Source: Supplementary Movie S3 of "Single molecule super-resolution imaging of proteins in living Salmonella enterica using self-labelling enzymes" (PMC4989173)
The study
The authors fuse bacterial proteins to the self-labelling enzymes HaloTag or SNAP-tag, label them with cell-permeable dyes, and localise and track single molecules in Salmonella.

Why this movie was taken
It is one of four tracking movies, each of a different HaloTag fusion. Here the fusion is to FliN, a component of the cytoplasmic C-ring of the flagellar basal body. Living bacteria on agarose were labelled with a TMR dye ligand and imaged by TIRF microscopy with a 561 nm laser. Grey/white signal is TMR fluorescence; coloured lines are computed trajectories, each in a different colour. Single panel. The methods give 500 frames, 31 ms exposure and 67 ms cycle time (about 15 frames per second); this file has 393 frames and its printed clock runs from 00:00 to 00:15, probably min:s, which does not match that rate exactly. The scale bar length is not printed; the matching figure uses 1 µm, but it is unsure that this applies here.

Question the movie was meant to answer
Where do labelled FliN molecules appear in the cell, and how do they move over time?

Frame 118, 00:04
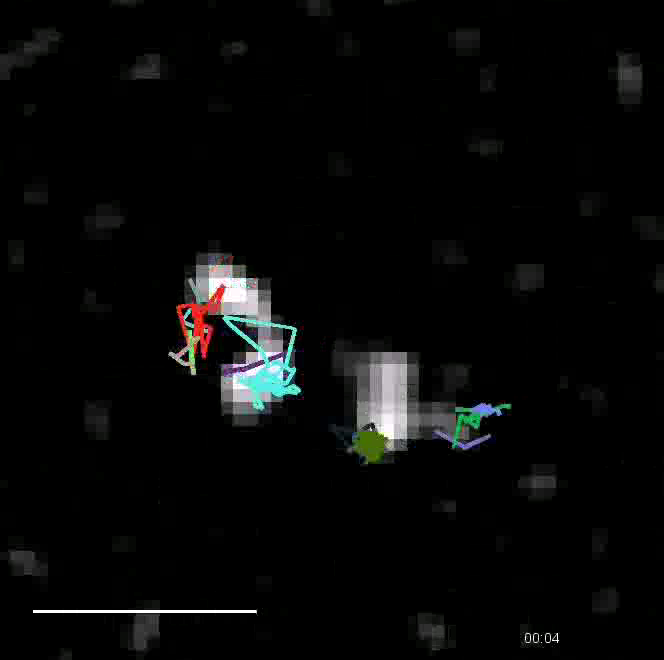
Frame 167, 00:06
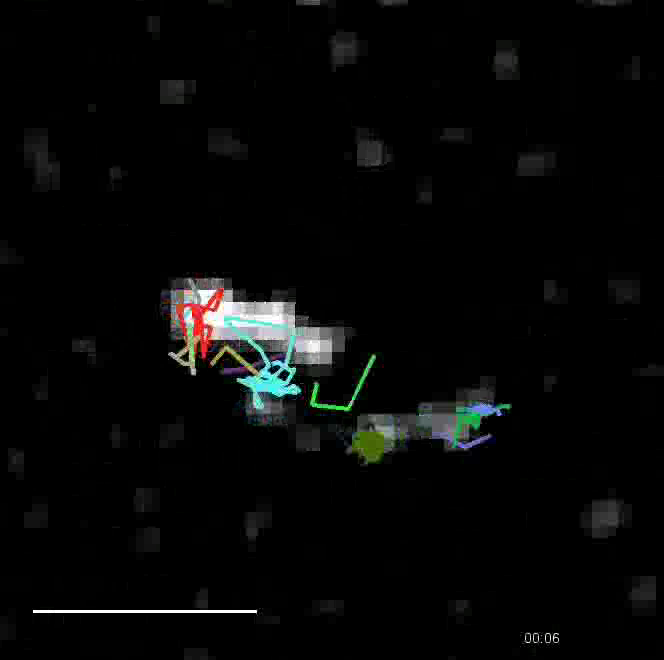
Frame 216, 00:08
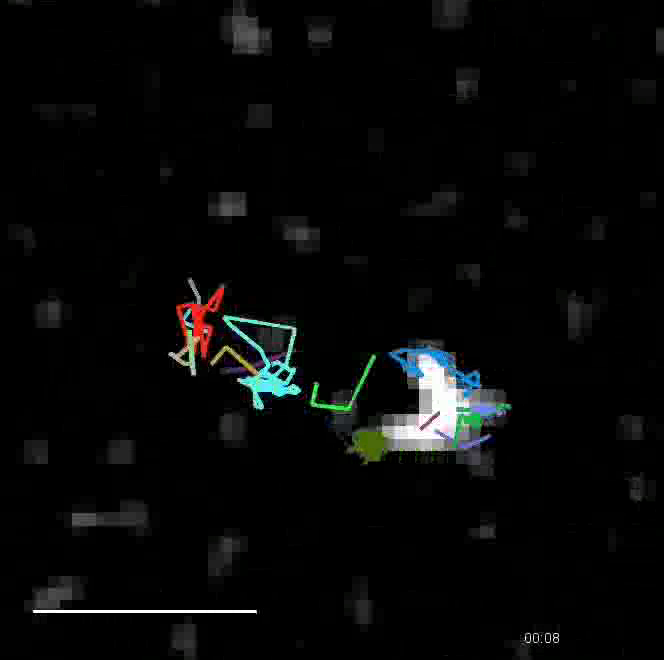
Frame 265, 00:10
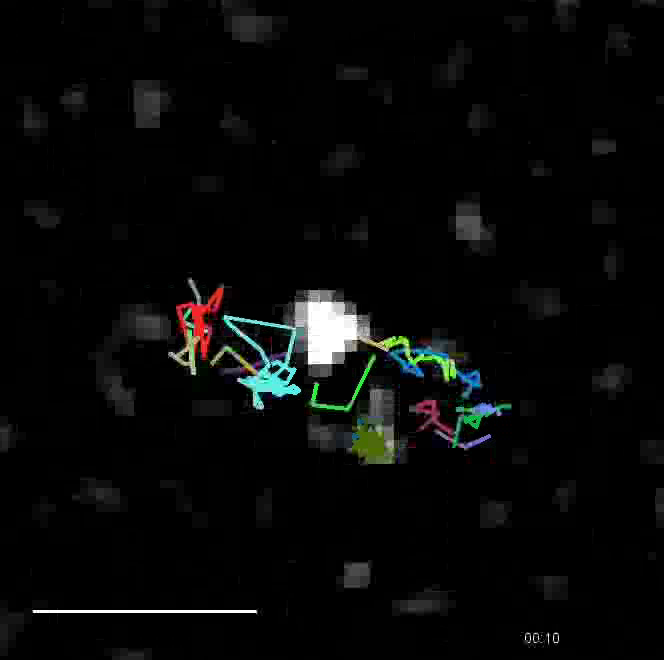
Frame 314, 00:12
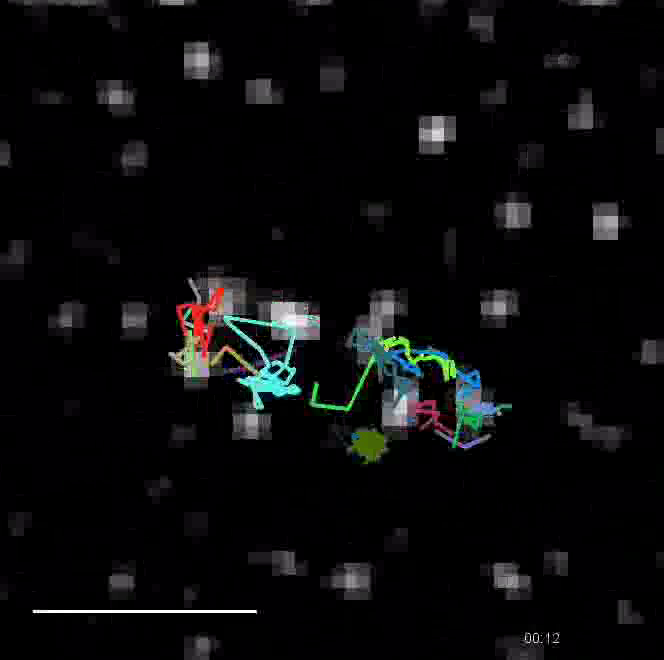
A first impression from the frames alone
Slow FliN foci retrace nearly the same curved path along one flank, outward and later back. Seen: a track runs outward along the flank around 00:07. A separate one around 00:09–00:10 returns along almost the same curve, followed by more slow wandering until about 00:11. The focus takes about 0.15–0.2 bar per sampled interval and stays compact, unlike the fast patches. Inference: this may be one long-lived complex sliding in or at the membrane, seen partly edge-on so that its path looks like a line. Candidates are a mobile membrane base carrying FliN, an unanchored assembly intermediate, or FliM–FliN or FliH–FliN at the membrane. Established knowledge: membrane complexes in bacteria diffuse far more slowly than small cytoplasmic proteins. The gaps between tracks mean it could also be different molecules.

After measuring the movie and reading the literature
Slow motor-protein spot hugs one cell edge
In one Salmonella cell, a bright spot of the flagellar motor protein FliN drifts slowly along one edge twice, in opposite directions; staying at the edge fits a particle on the membrane, but the overlap of the two paths is what random motion in a narrow cell can give, and the two passages may be different molecules.

FliN belongs to the ring at the base of the flagellar motor. In one Salmonella cell, one bright FliN focus at a time travels slowly along one edge, in two passages. That is the whole count: 2 passages, 1 cell, 1 FliN movie.

What could not be tested comes first. There is no membrane marker, mutant or sparse labelling, so what moves, and whether both passages are the same molecule, is not shown.

The passages are real in the grey signal. A focus was found in 32 of 32 frames outward (171-202) and 55 of 55 from the return onwards (239-293), with median steps near 0.06 bar. The return lies a median 0.023 bar from the outward path, though 10% of points are over 0.11 bar away. Scatter is 7-8 px across the band and 32-35 px along it, at the cell outline.

Between the passages a bright focus is at mid-width. A strict linker gives two separate runs, and the second begins in mid-cell. If one particle made both, it left the edge and came back.

The retracing is ordinary: simulated confined diffusion overlaps as closely in 8-16% of runs for one window and 38-45% for the best window. Staying at the edge is more telling. One such stay appears in 68-80% of membrane simulations against 8-36% of cytoplasmic ones; two on the same side in 13-40% against 0-4%. The criterion was chosen after seeing the data, and the second comparison assumes one particle.

Two measurements do not help. Mid-cell motion has about three times the mean squared displacement of edge motion (732 against 204-280 px2), while the membrane model predicts 1.2-1.4 times; steps along the edge slow as well. Mislinks, another molecule or a change of state must contribute. Step direction does not separate the models. I therefore put membrane association at about 60%, and one particle for both passages at about 40%.

None of the 3 other movies has a comparable travelling run, but two fade early.

The source paper draws both tracks in Fig. 5A and pools FliN into D = 0.06 um2/s, probably reflecting turnover; Figs. 4, 6 and S12 add no individual account. Its frame time and scale bar do not agree with Fig. S12 and the optics, so absolute D here is only 0.01-0.08 um2/s.

The nearest paper opened shows rare mobile FliM spots moving with FliF in B. subtilis. An unanchored base in Salmonella would be the same kind of event; two-colour tracking with FliF would decide. Modest interest.

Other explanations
1. Different molecules in the two passages (about 60%; compatible with membrane binding). For: strict linker leaves two runs, joins at 202-204 and 235-238 are ambiguous, and mobility differs about 3-fold in between. Against: similar brightness, as far as saturation allows.
2. Slow cytoplasmic FliN assembly (about 25%). For: mid-width positions, undecided anisotropy, one edge stay in 8-36% of simulations. Against: two same-side stays in 0-4%, if one particle.
3. Fixed track or directed transport (under 5%). Against: frequent reversals, and confined diffusion matches the overlap.
4. Drift or cell motion (under 2%). Against: the passages run in opposite directions while the fixed site and other foci do not follow (by eye).
5. Overlay or tracking artefact (under 3%). Overlay is displaced, but raw foci show the same passages.
6. Released HaloTag (under 5%). The paper saw a 33 kDa band but says it gives no localised signal; a free 33 kDa protein should move far faster (established knowledge).

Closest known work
Nearest, opened in passages: PMC12153297. B. subtilis FliM-GFP/FliM-Halo in TIRF; about 5% of basal bodies are mobile, moving FliM stays co-localised with FliF, and mobility falls with maturation. Same: C-ring protein in a mobile spot beside fixed ones. Different: species, FliM not FliN, 250 ms intervals, FliF marker. It cites earlier E. coli work on basal bodies showing free and restricted diffusion (not opened). Left as new: only one or two such FliN passages in a Salmonella cell, without proof of what moves.
PMC4161238 (opened): E. coli FliN exchange, consistent with FliM-FliN units; no such edge track in the passages read.
PMC9769973 (opened): Yersinia sorting-platform proteins, bound or cytosolic at about 1.1-14 um2/s, far faster.
PMC10769875 (abstract only): mobile cytosolic pods. PMC4276291 (abstract only): membrane protein diffusion in E. coli.

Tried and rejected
- Retracing as evidence of a fixed path: confined-diffusion simulations match the overlap in 8-16% (fixed window) and 38-45% (best window) of runs. Rejected.
- Slower motion at the edge as proof of an edge-on membrane: the 3-fold drop exceeds the simulated 1.2-1.4-fold and also affects along-axis steps. Withdrawn from the first version.
- Step anisotropy: undecided.
- Linking backwards before about frame 167: a loose gate chained through many foci with jumps of 50-120 px, so no link to the earlier cyan site is claimed.
- Counting dyes from a bleaching step: not attempted, display is saturated.
- Affine correction of the overlay: matched points too scattered.
- Pixel calibration from the other movies: block pitch inconsistent.

